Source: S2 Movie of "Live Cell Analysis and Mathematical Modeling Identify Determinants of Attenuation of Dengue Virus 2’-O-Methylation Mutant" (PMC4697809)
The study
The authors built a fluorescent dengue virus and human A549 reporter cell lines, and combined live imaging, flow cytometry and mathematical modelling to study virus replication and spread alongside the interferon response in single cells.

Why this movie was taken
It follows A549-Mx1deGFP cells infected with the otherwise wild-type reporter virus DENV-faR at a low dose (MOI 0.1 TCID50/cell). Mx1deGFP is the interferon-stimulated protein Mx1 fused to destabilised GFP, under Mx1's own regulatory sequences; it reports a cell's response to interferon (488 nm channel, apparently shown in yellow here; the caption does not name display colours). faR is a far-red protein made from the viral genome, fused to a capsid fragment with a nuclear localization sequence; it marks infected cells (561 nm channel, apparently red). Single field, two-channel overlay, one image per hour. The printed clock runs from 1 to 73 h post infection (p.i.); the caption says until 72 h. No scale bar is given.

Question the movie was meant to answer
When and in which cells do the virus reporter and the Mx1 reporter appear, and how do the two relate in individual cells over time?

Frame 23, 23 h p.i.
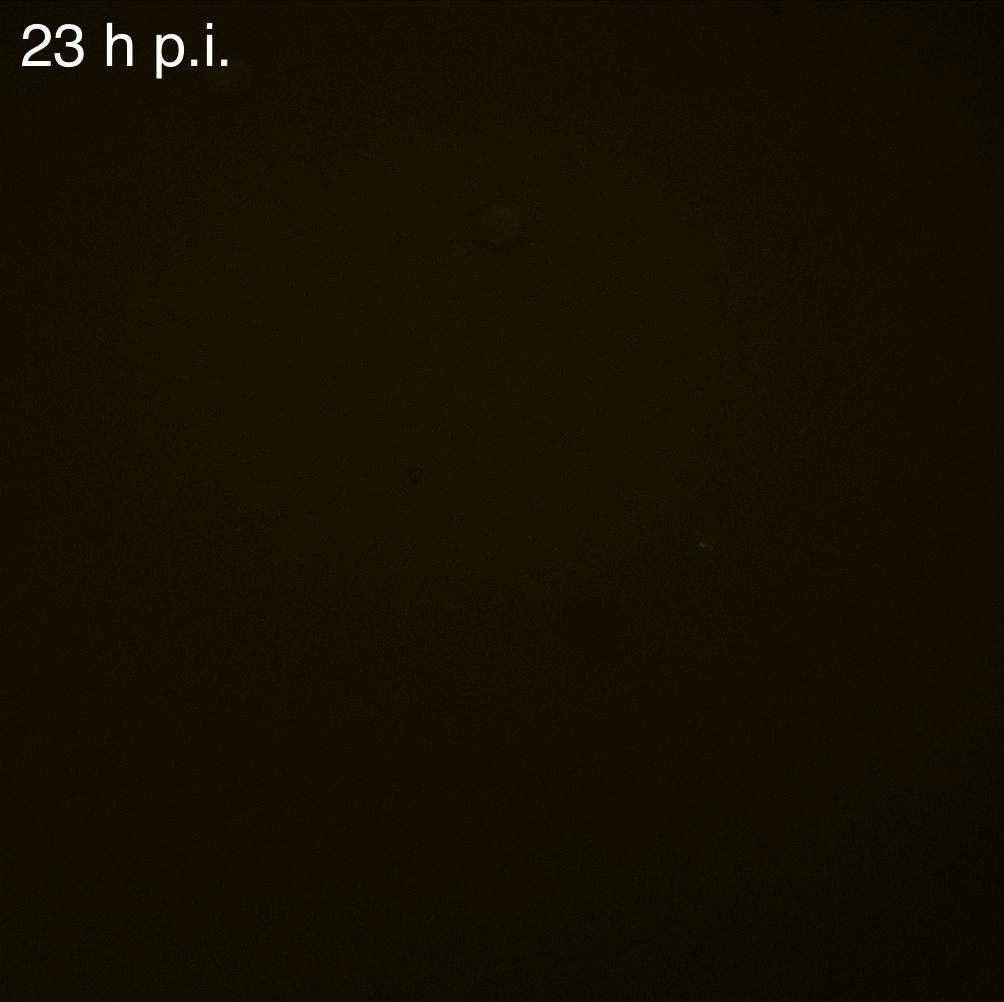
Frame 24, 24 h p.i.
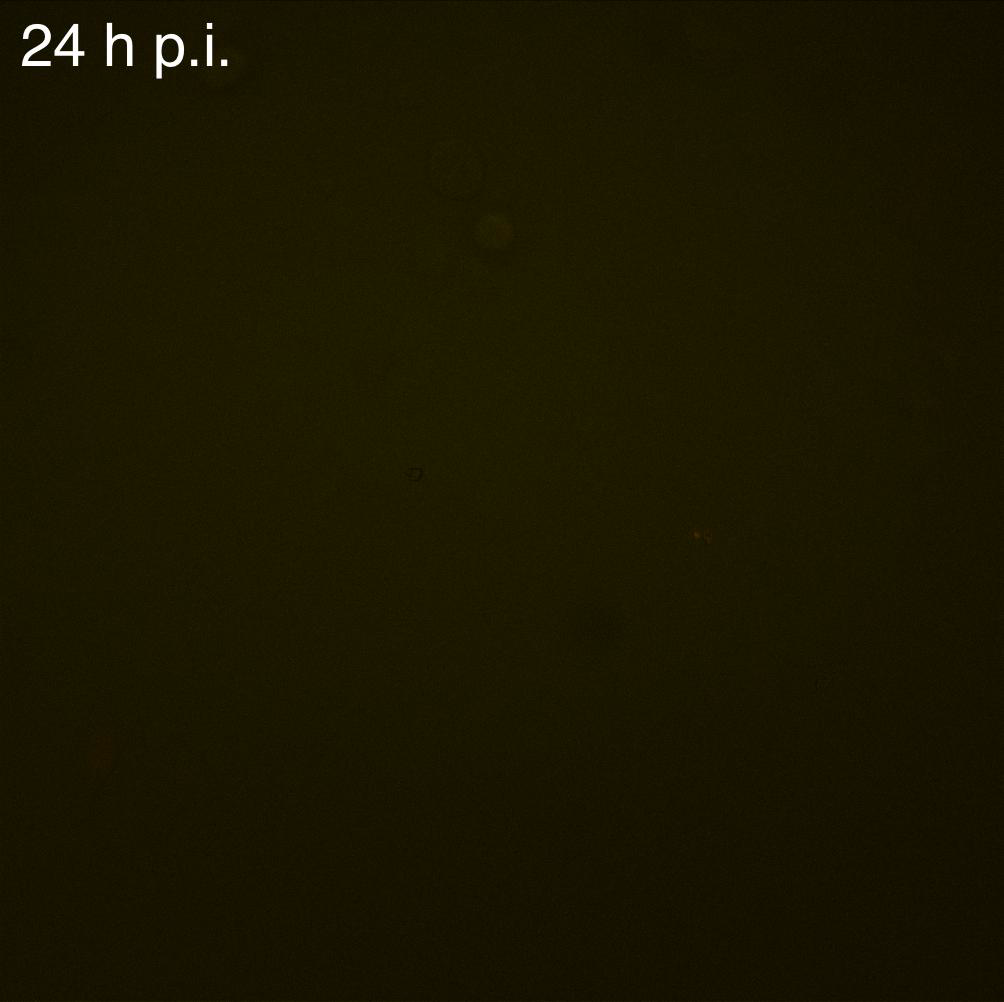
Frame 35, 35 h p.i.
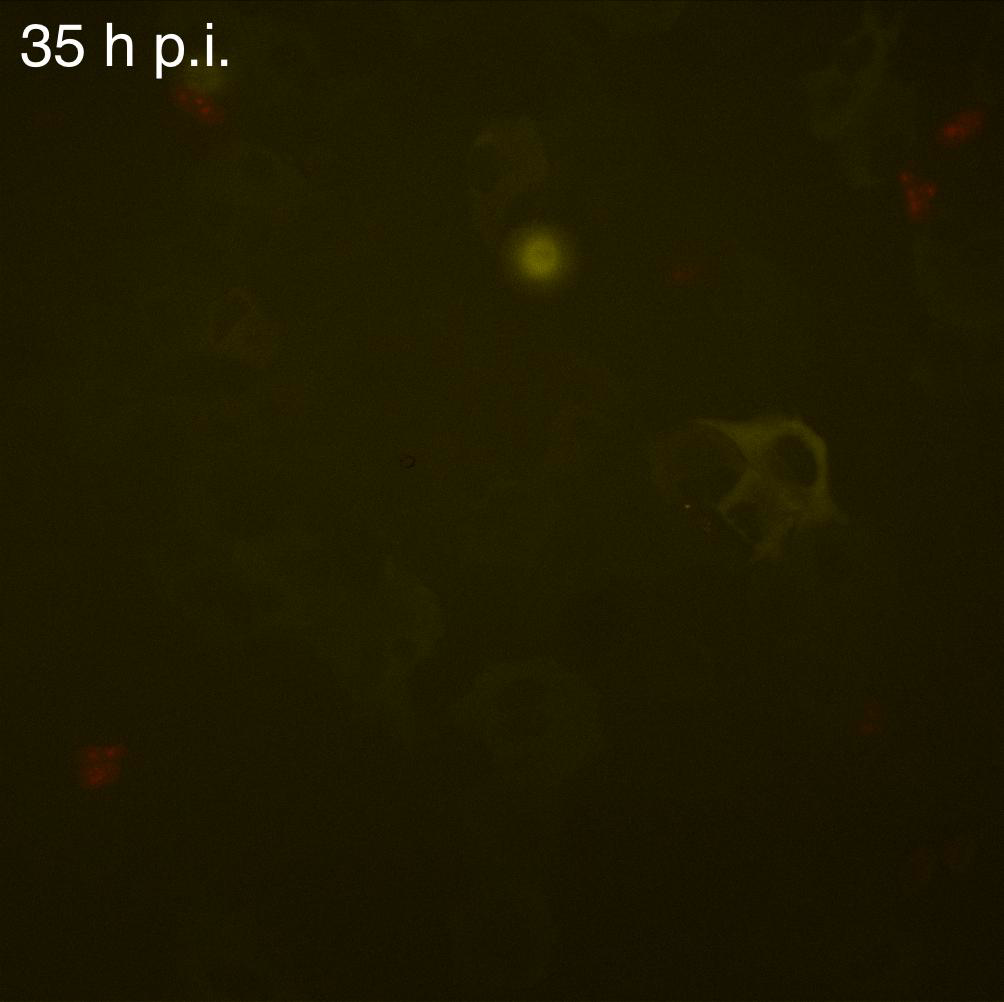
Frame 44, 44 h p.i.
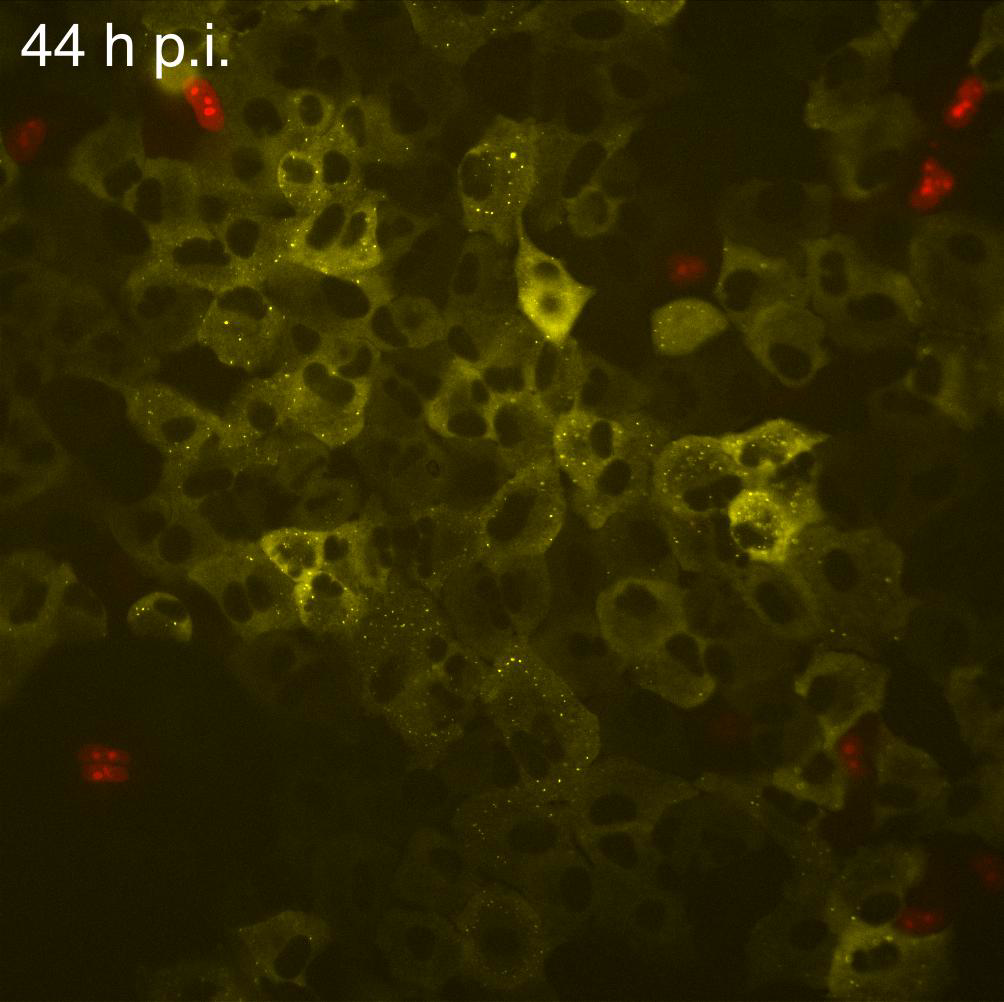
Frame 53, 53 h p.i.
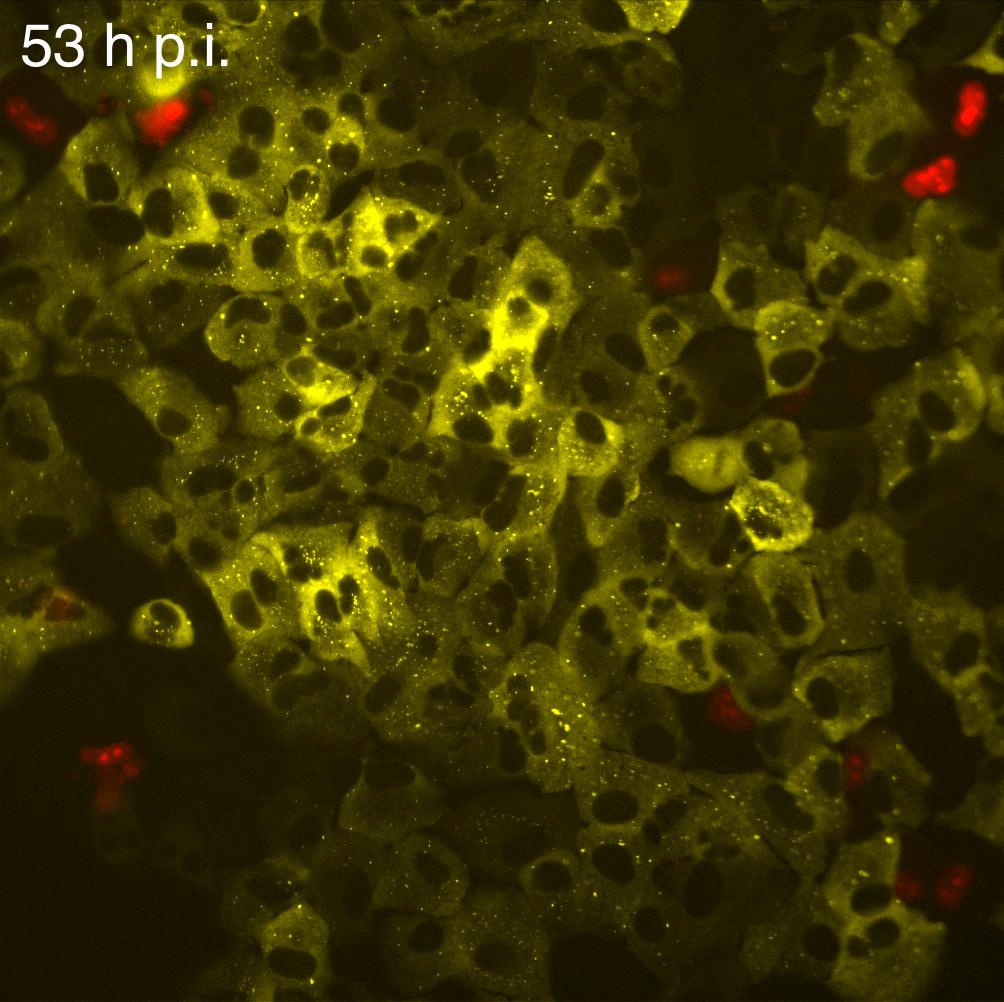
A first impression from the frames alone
The first interferon responders are a few scattered cells not next to visible virus, hours before the rest. Seen: at 31-35 h only a small group, the rounded cell and a cell touching one faR nucleus are distinct, while most of the sheet rises at about 38-44 h. The first group has no evident faR, and most immediate neighbours of faR nuclei do not lead. Inference: the early group may be highly sensitive cells, or cells that took up virus, sensed it and aborted infection before faR appeared. Such cells could be the main interferon source, so the visible virus would mark the wrong cells as instigators. Defective or reporter-deleted genomes could do the same.

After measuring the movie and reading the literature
First interferon responders are probably the ordinary early tail
A few cells without visible virus do switch on an interferon-response reporter hours before the rest, but two of the four first sites sit beside infected cells, and their lead fits the known cell-to-cell scatter in interferon responses.

Two tests first, because they limit the claim. The stated position, 'not next to visible virus', holds for 2 of 4 sites visible by 33 h; the other two adjoin faR nuclei, and the four together lie closer to faR than random cell patches (P = 0.041, uncorrected). And no movie shows uniform interferon alone, nor is viral or interferon RNA measured, so the cause cannot be settled here.

The early lead is real. A touching group and a rounded cell rise at 31 h, when 0.2% of cell-covered patches are positive, against 46% at 38 h and 97% at 42 h. Scaling each patch to its own later level keeps the flat group early. The rounded cell is weaker evidence, being thick and loosely attached. Neither shows faR of its own to 73 h.

Mx1 reports a response to interferon, so a faR-negative leader is expected to be a recipient. Onsets form one continuous spread with SD 2.1 h and no separate early class. The source paper shows an even wider spread under uniform IFN-alpha, though with the IFIT1 reporter, and its flow cytometry of this cell line, virus and dose finds 1.47% Mx1-positive, faR-negative cells at 36 h and 35.6% at 48 h. A few early responders are ordinary for this system.

Measurements against this reading: patches beside one top-right faR nucleus are among the earliest in the field, suggesting local interferon there; bulk IFN-lambda is undetectable at 36 h at this dose, so uniform interferon is assumed; neighbour timing is correlated to about 120 px, which fits local signalling as well as sister cells. Yet other faR nuclei have late or unremarkable surroundings, and patch-level distance to faR is at chance in both movies.

The first reader's idea, that the leaders are silently infected sources, has little support. Surroundings of the group are only mildly early (rank 0.16-0.25 of all positions), and those of the rounded cell are late (0.84-0.93). The E217A mutant shows responders can vastly outnumber visible virus (9.15% against 0.11% at 24 h), which leaves room for hidden sources but equally fits interferon reaching many cells. A parainfluenza study used a direct promoter reporter for this question; this movie has none.

In S1 a few faR-negative cells also lead (5 of 5 sites viewed), some with faR cells nearby. The paper already prints this field and plots its onsets. I put the ordinary-tail account at about 65%, local interferon at 20%.

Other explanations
1. Local interferon from infected cells, visible, late-appearing or outside the field: about 20%. For: 2 of 4 sites adjoin faR; the early top-right patches; a faR cell emerging at 43 h beside the group. Against: patches around (682,274) are late (rank 0.92-0.95), around (869,720) unremarkable (0.12-0.24), and 100-160 px from the second top-right nucleus late (0.97); the paper's model treats gradients as negligible.
2. Leaders are themselves silently or abortively infected sources (the first reader's idea, including defective or reporter-deleted genomes): about 10%. For: the group's surroundings are somewhat early (36.6 h at 70-130 px); with the E217A mutant 9.15% of cells are Mx1+ at 24 h when 0.11% are faR+, so responders can far outnumber visible virus. Against: the group's ring is unexceptional (rank 0.16 and 0.25 among all cell positions) and the rounded cell's surroundings are late (0.84, 0.93); dsRNA-positive cells only modestly exceed faR-positive ones (30% versus about 4% at 10 h, close by 20 h, by eye from S5C); Mx1 reports response, not production.
3. Optics (thickness, focus, threshold): about 5% as the whole account. It affects the rounded cell; the flat group remains early after self-normalisation.

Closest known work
Nearest: PMC4697809 (opened; the source): same field, onset spread and faR-negative responders. Left over: only the distance and neighbour-timing measurements, which are inconclusive.
PMC9910831 (passages): first responders to poly(I:C) are a small, transiently heritable fraction, with clusters of STAT1/2-translocated cells at 7 h. Differs: mouse fibroblasts; first responder means interferon producer.
PMC3107429 (passages): A549 IFN-beta-promoter GFP with PIV5; most infected cells do not activate the promoter, defective viruses do; cells around plaques are MxA-positive only if the plaque holds a GFP-positive cell. Precedent for the first reader's idea with a direct source reporter and another virus.
PMC3265471 (passages): IFN-beta made by only a fraction of Sendai-infected cells.
PMC6798124 (passages): influenza; ISGs higher in bystanders, and a high-interferon cluster with lower viral gene expression at MOI 2.
Rand et al 2012, cited by the source, was not opened.

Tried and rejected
FaR in the early cells to 73 h: none in the rounded cell or lower group; the upper-window rise overlaps a neighbour. Early equals merely bright: rejected, rho 0.08. Avoidance of faR: not supported; patch test at chance, site test leaning towards faR. Ring of early onset round each leader: group rank 0.16 and 0.25, rounded cell 0.84 and 0.93, blob 0.57 and 0.66, so no consistent ring; the earlier plain distance bins made the group's ring look stronger than this comparison does. Orange patches as faR: rejected as compression. S1 thresholds at 26-29 h catch compression blocks, so leaders were checked in crops.

